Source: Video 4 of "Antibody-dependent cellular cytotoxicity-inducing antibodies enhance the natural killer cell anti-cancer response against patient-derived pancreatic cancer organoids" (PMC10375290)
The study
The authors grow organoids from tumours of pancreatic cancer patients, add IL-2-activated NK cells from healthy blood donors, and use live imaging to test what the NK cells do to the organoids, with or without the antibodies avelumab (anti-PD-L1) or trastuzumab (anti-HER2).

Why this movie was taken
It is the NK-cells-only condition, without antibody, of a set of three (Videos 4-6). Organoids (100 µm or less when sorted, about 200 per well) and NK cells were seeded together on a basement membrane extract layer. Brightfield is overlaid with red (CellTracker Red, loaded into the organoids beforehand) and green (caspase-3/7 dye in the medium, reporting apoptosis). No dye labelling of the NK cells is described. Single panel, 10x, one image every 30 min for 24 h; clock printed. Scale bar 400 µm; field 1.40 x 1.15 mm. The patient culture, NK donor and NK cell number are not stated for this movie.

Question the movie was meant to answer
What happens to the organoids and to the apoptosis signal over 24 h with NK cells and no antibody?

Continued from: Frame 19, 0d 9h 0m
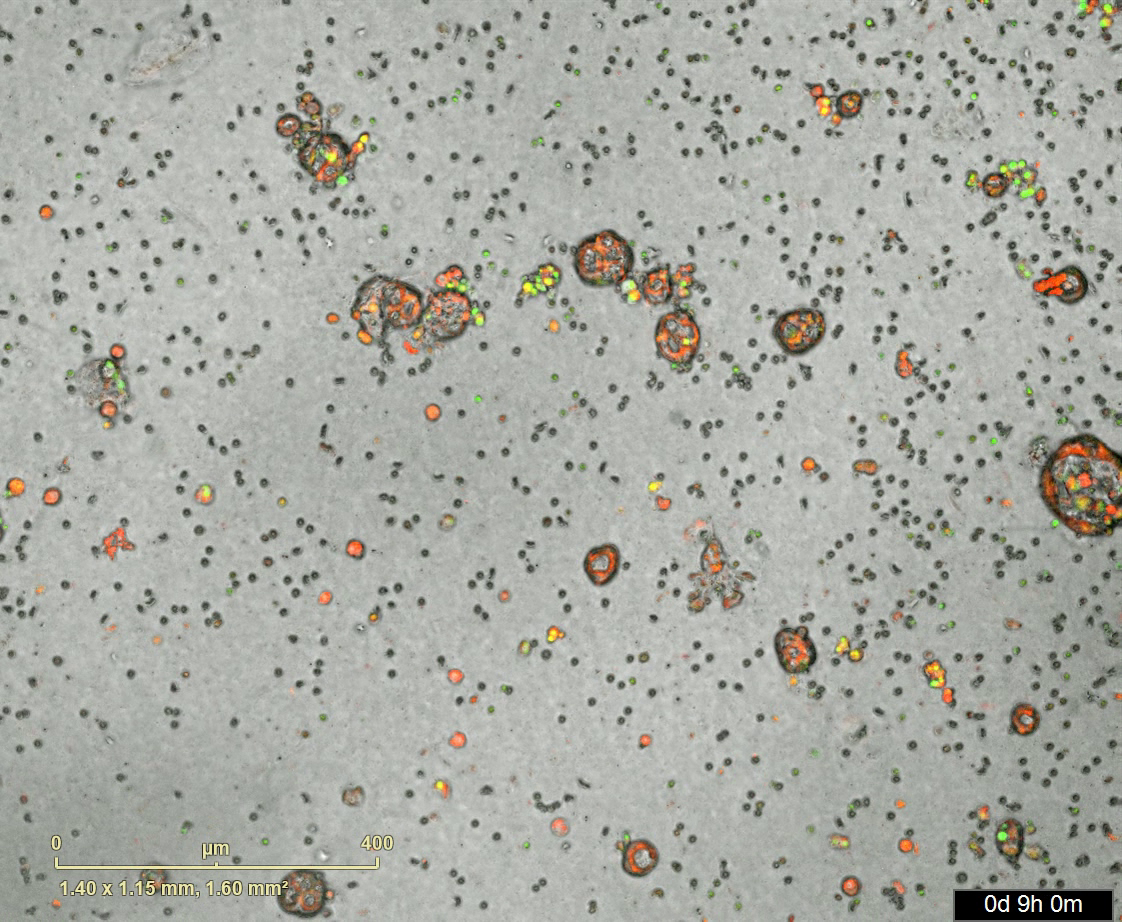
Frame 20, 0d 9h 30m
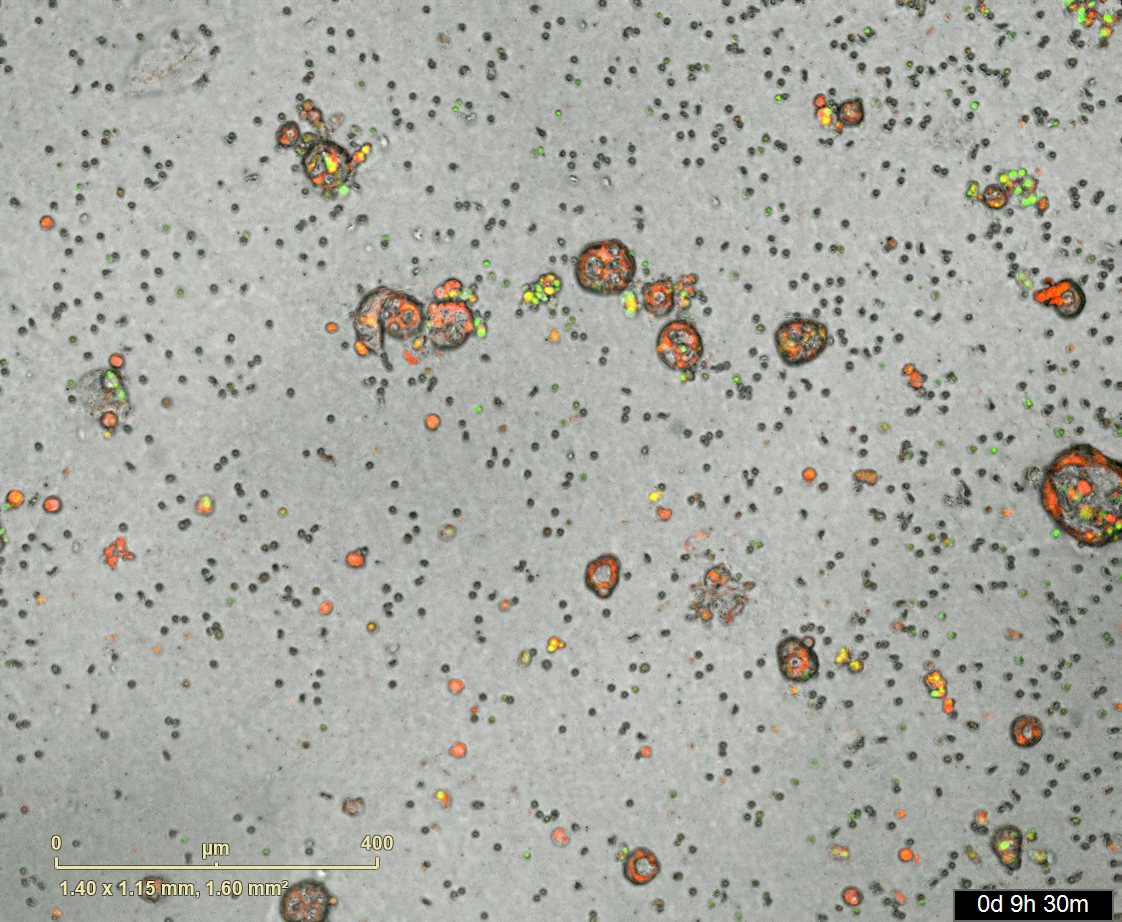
Two fates are diverging: an organoid that has lost its closed epithelium is settling onto the matrix, while neighbours with only local apoptosis still hold together. The collapsed cyst's remaining upright core folded down within 30 min into a low rosette of lobes. Its total CellTracker signal fell by only about 6%, and no strong caspase signal appeared, so a sudden wave of membrane rupture is unlikely. The cells are more probably flattening and rearranging, although some lobes could be dead material.

In the drawn-together pair, a cleft already visible at 8h 30m has widened between a pale crescent of wall and the rounded, loaded epithelium beside it. Junctions may be failing there, or the surviving cells may be contracting away from injured ones.

Several compact organoids, including two chain members, keep smooth, loaded walls, and some lumens look clearer, perhaps partly from focus. The chain's middle member is again a neat small ring. The isolated organoid beyond the chain retains its outline despite internal caspase signal. The largest also keeps its wall around caspase-positive luminal cells. NK cells remain widely scattered, no denser beside organoids than elsewhere by any clear margin, so any killing still looks local.

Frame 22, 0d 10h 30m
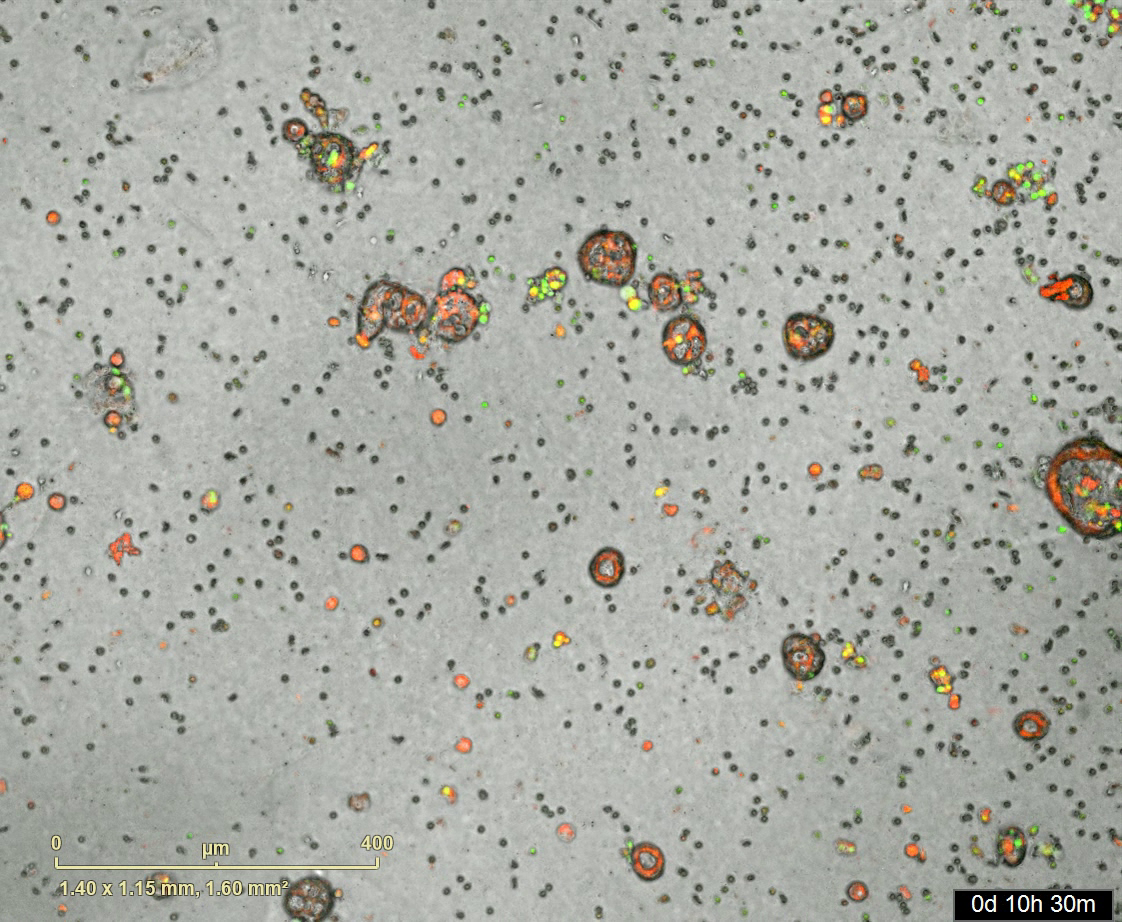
Local death and epithelial reshaping are now running side by side. In the drawn-together pair, the cleft has narrowed but not sealed: the crescent and the rounded epithelium now meet along one side, leaving a notch below. Living cells probably kept adhesions there and are pulling the crescent in by actomyosin contraction, although rotation could hide part of the gap. A small isolated cyst also changed from angular to smoothly oval, with its loaded wall intact.

Injury continues at the edges. In the chain, one caspase-positive body swelled into a pale sphere by 10h 0m beside a still-bright one, consistent with an uncleared apoptotic cell becoming secondarily necrotic. A bud on the budded organoid stretched into a ragged string of bodies, some with caspase signal, suggesting that its cells are dying or detaching, and caspase signal inside the same organoid has also grown.

The chain's lower member shows a more distinct internal caspase focus but keeps its wall. The largest organoid's wall also persists. NK cells remain dispersed, so any killing is still local.

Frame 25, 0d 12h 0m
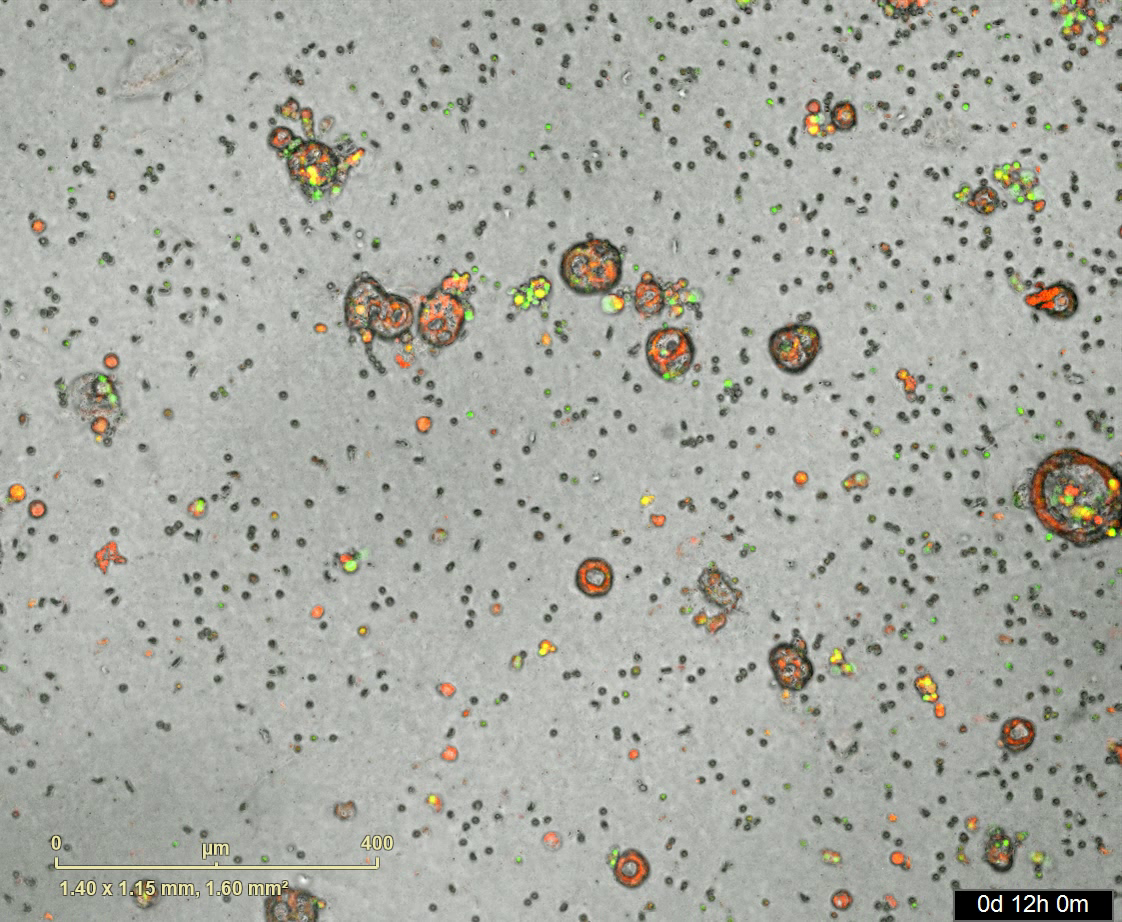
Apoptosis has now reached a tumour cell that had long stayed healthy-looking, while many organoid walls still resist. This lone CellTracker-loaded cell was round and caspase-negative at 11h 30m, then split by 12h 0m into a loaded part and a strongly caspase-positive one. So late, this abrupt switch fits a chance NK encounter better than preparation damage, though slow stress from detachment remains possible and no lethal contact is resolved.

In the chain, the middle member lost its smooth rim by 11h 30m and is now a compact, irregular core beside more caspase-positive bodies, suggesting outer cells are dying or being shed. The lower member instead keeps a thick, loaded wall while its internal caspase focus has become less distinct, possibly through extrusion, signal loss or a focus change.

A small cyst has rounded further, and the largest organoid still contains caspase-positive luminal cells behind its loaded wall. A short file of NK-like cells gathered at the drawn-together pair, without clear new killing there.

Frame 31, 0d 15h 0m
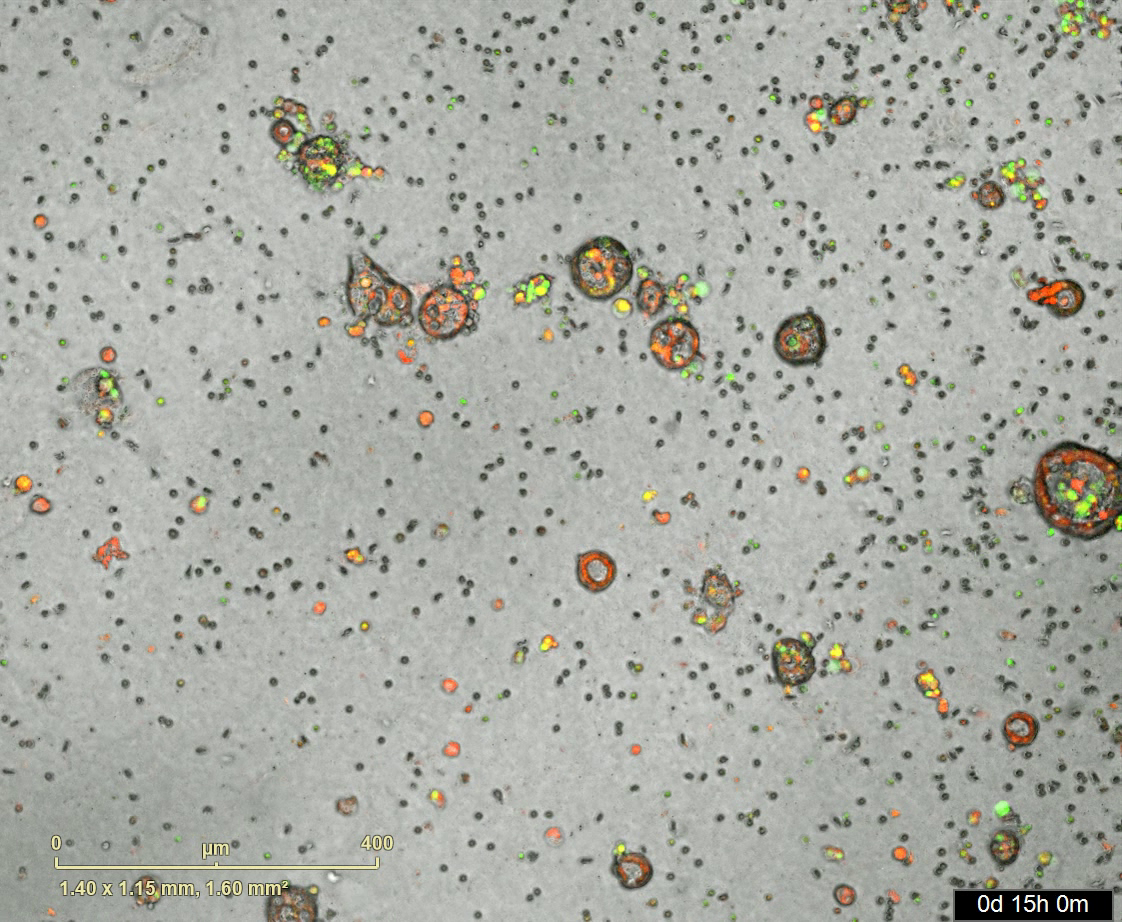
Apoptosis is accumulating in organoids that were already injured, inside them as well as at their margins. The budded organoid had a bright internal focus by 12h 0m; it is now a smaller core speckled with caspase signal throughout and ringed by shed caspase-positive bodies, so death did not simply advance from the outside in. A compact organoid near the collapsed cyst, largely caspase-negative at 12h 0m, gained caspase signal by 13h 0m and is now rough-edged with dimmer CellTracker. Two cells that had spread beside the collapsed cyst are also turning caspase-positive, hours after they flattened. NK hits or stress-induced death would both fit.

The NK cells have become more mobile: about half now shift more than 5 µm in 30 min, against under a third at the start, and more are elongated. That could bring more tumour cells into contact, although no crowding around organoids follows.

The drawn-together pair, whose cleft had closed by 12h 0m, turned ragged and now tapers to a pale point, with little new caspase signal. Its neighbour became rounder, separating from dying bodies at its edge, perhaps by extruding damaged cells and resealing. The smooth isolated cyst keeps its lumen, and the largest organoid keeps its loaded wall around apoptotic contents.

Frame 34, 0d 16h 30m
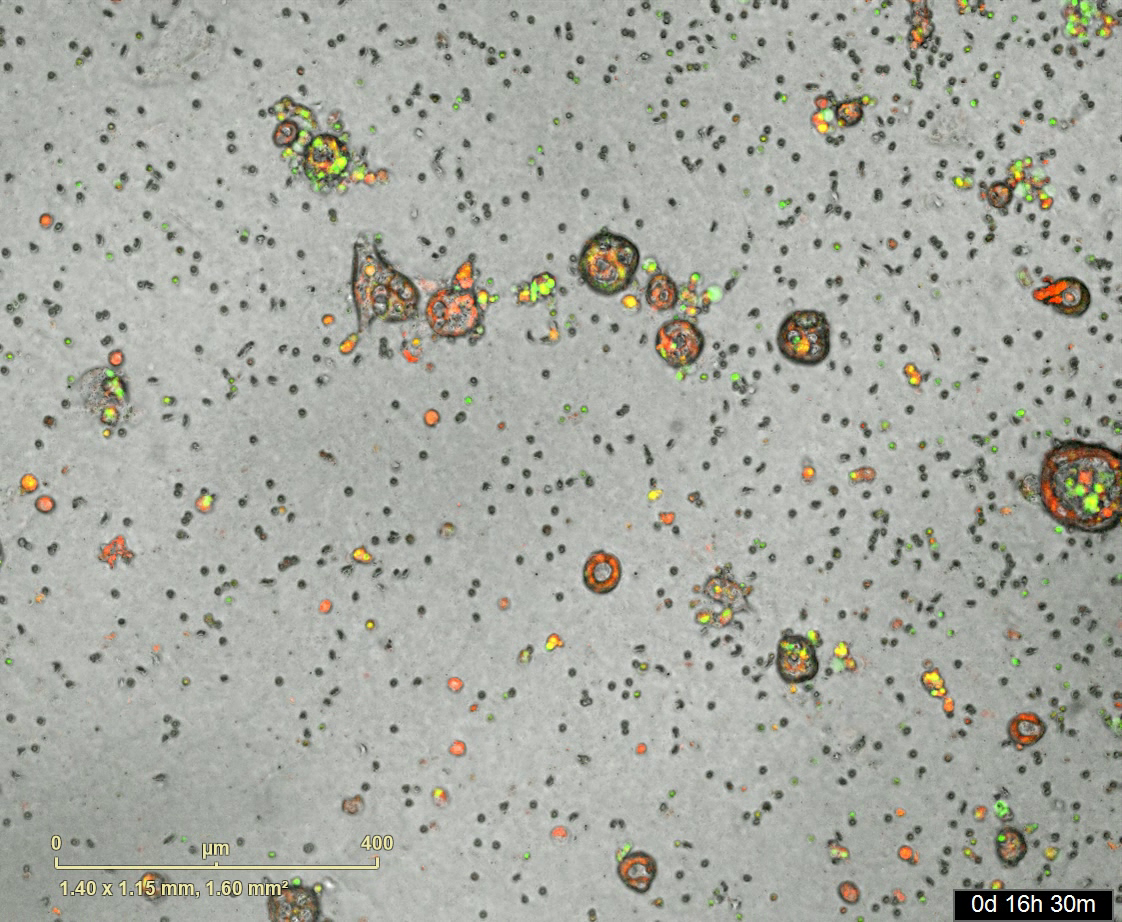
Surviving epithelium is remodelling while apoptosis keeps accumulating: the total caspase-positive area grew by about 12% in 90 min, no slower than over the preceding hours. By 16h 0m the drawn-together pair had stretched from a single point into an angular sheet, with a tail running to a caspase-positive body at its edge. It keeps its inner chambers, so its living cells are probably adhering to the matrix and pulling across it, or dragging dying cells along. On its rounder neighbour, loose CellTracker-loaded bodies have gathered into a horn, so its edge had not fully sealed.

The compact organoid near the collapsed cyst is smoother-edged again, with caspase signal inside. Its rough margin at 15h 0m therefore did not commit it to collapse, perhaps because shedding and contraction tidied the wall. The collapsed cyst's remnant flattened further, and the two cells beside it are now strongly caspase-positive.

The budded organoid's caspase signal brightened, and a loaded cluster at the field's edge stretched into a ragged string. The isolated smooth cyst and the largest organoid keep their walls despite many nearby NK cells, which still show no mass convergence.

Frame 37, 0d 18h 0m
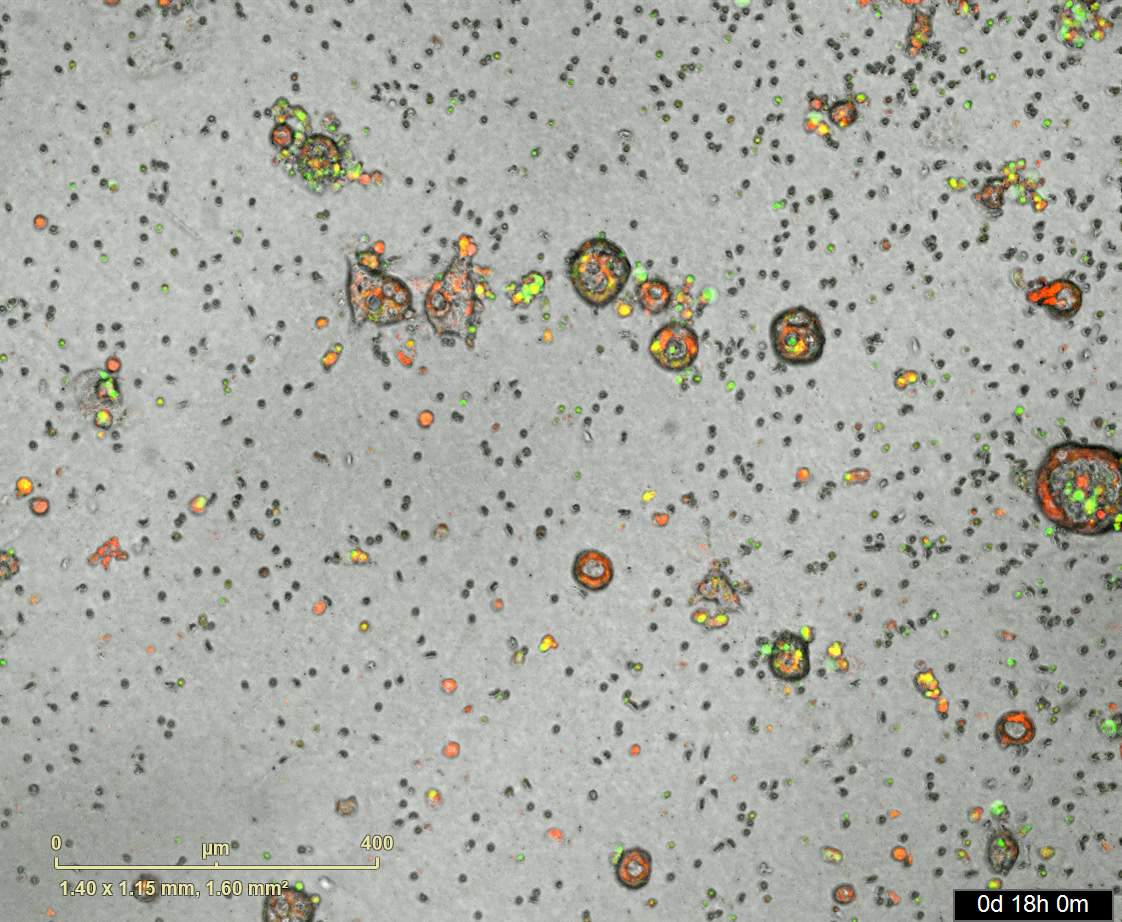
The second of two neighbouring organoids is now flattening and fraying, while apoptosis multiplies inside an organoid that still looks whole. The rounder neighbour, with the horn of loaded cells, frayed by 17h 0m and is now a pale, elongated mass around a chamber it has kept. Few new caspase foci appeared in its body, so spreading, pulling by surviving cells or leakage probably outpaced detectable apoptosis. The resealing I suggested at 15h 0m did not hold.

In the chain's lower member, the caspase-positive area grew by about 70% as one or two foci became several, yet its outline is still round. Dying cells are probably being kept within a wall that the survivors hold closed.

The drawn-together pair lost its tall point and separated from the caspase-positive body at its tail, as if a contractile attachment had let go. The collapsed cyst's remnant drew into a compact triangle by 17h 30m, which suggests that some cells there are alive and contracting, although debris could also be dragged together by NK cells or matrix.

A small organoid near the field's edge also lengthened and roughened, while the compact one near the collapsed cyst gained a caspase-positive body at its rim. The isolated cyst and the largest organoid still hold their walls.

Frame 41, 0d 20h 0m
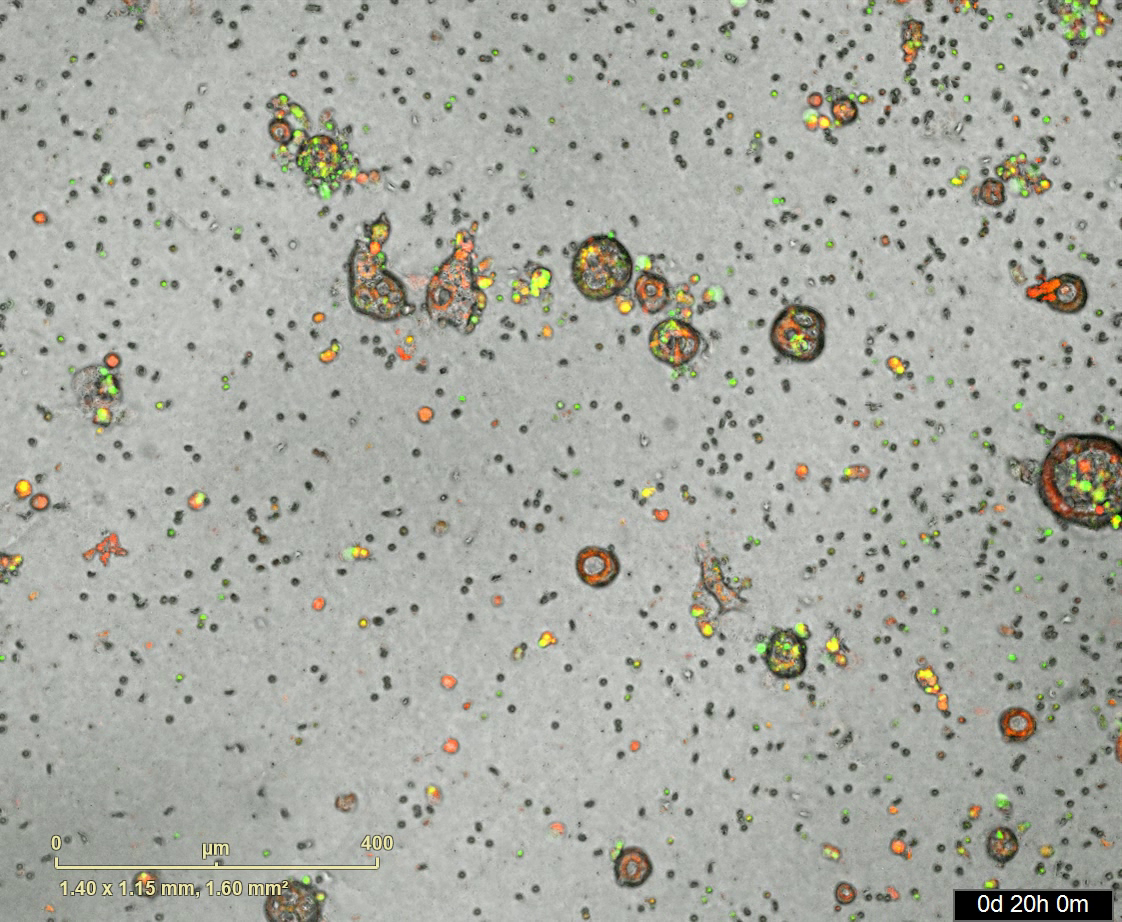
Surviving epithelial cells are still contracting and re-forming rounded tissue, even as death continues beside and within them. The drawn-together pair began to fold at about 18h 30m, when a notch appeared in its angular sheet, and by 20h 0m had curled into a smooth-edged comma with loaded, partly caspase-positive bodies at its tip. Release of matrix attachments under actomyosin tension would explain this rounding. Its pale neighbour fanned out and then drew in, so some of its cells probably remain adherent and contractile.

Two smaller structures also rounded: the roughened organoid near the field's edge, and a triangular remnant beside caspase-positive bodies. The remnant may be living cells resealing after apoptotic neighbours were shed. The collapsed cyst's triangle instead stretched into pale arms, by spreading survivors or by dragged debris.

The isolated organoid beyond the chain reached its strongest internal caspase signal at 19h 0m, about twice that at 18h 0m, then began to lose it, still with a thick, round wall. The chain's lower member now holds many foci. The budded organoid's core gained caspase foci, so its decline continues. The isolated cyst and the largest organoid still hold loaded walls, with NK cells dispersed around them, so exposure alone has not broken them.

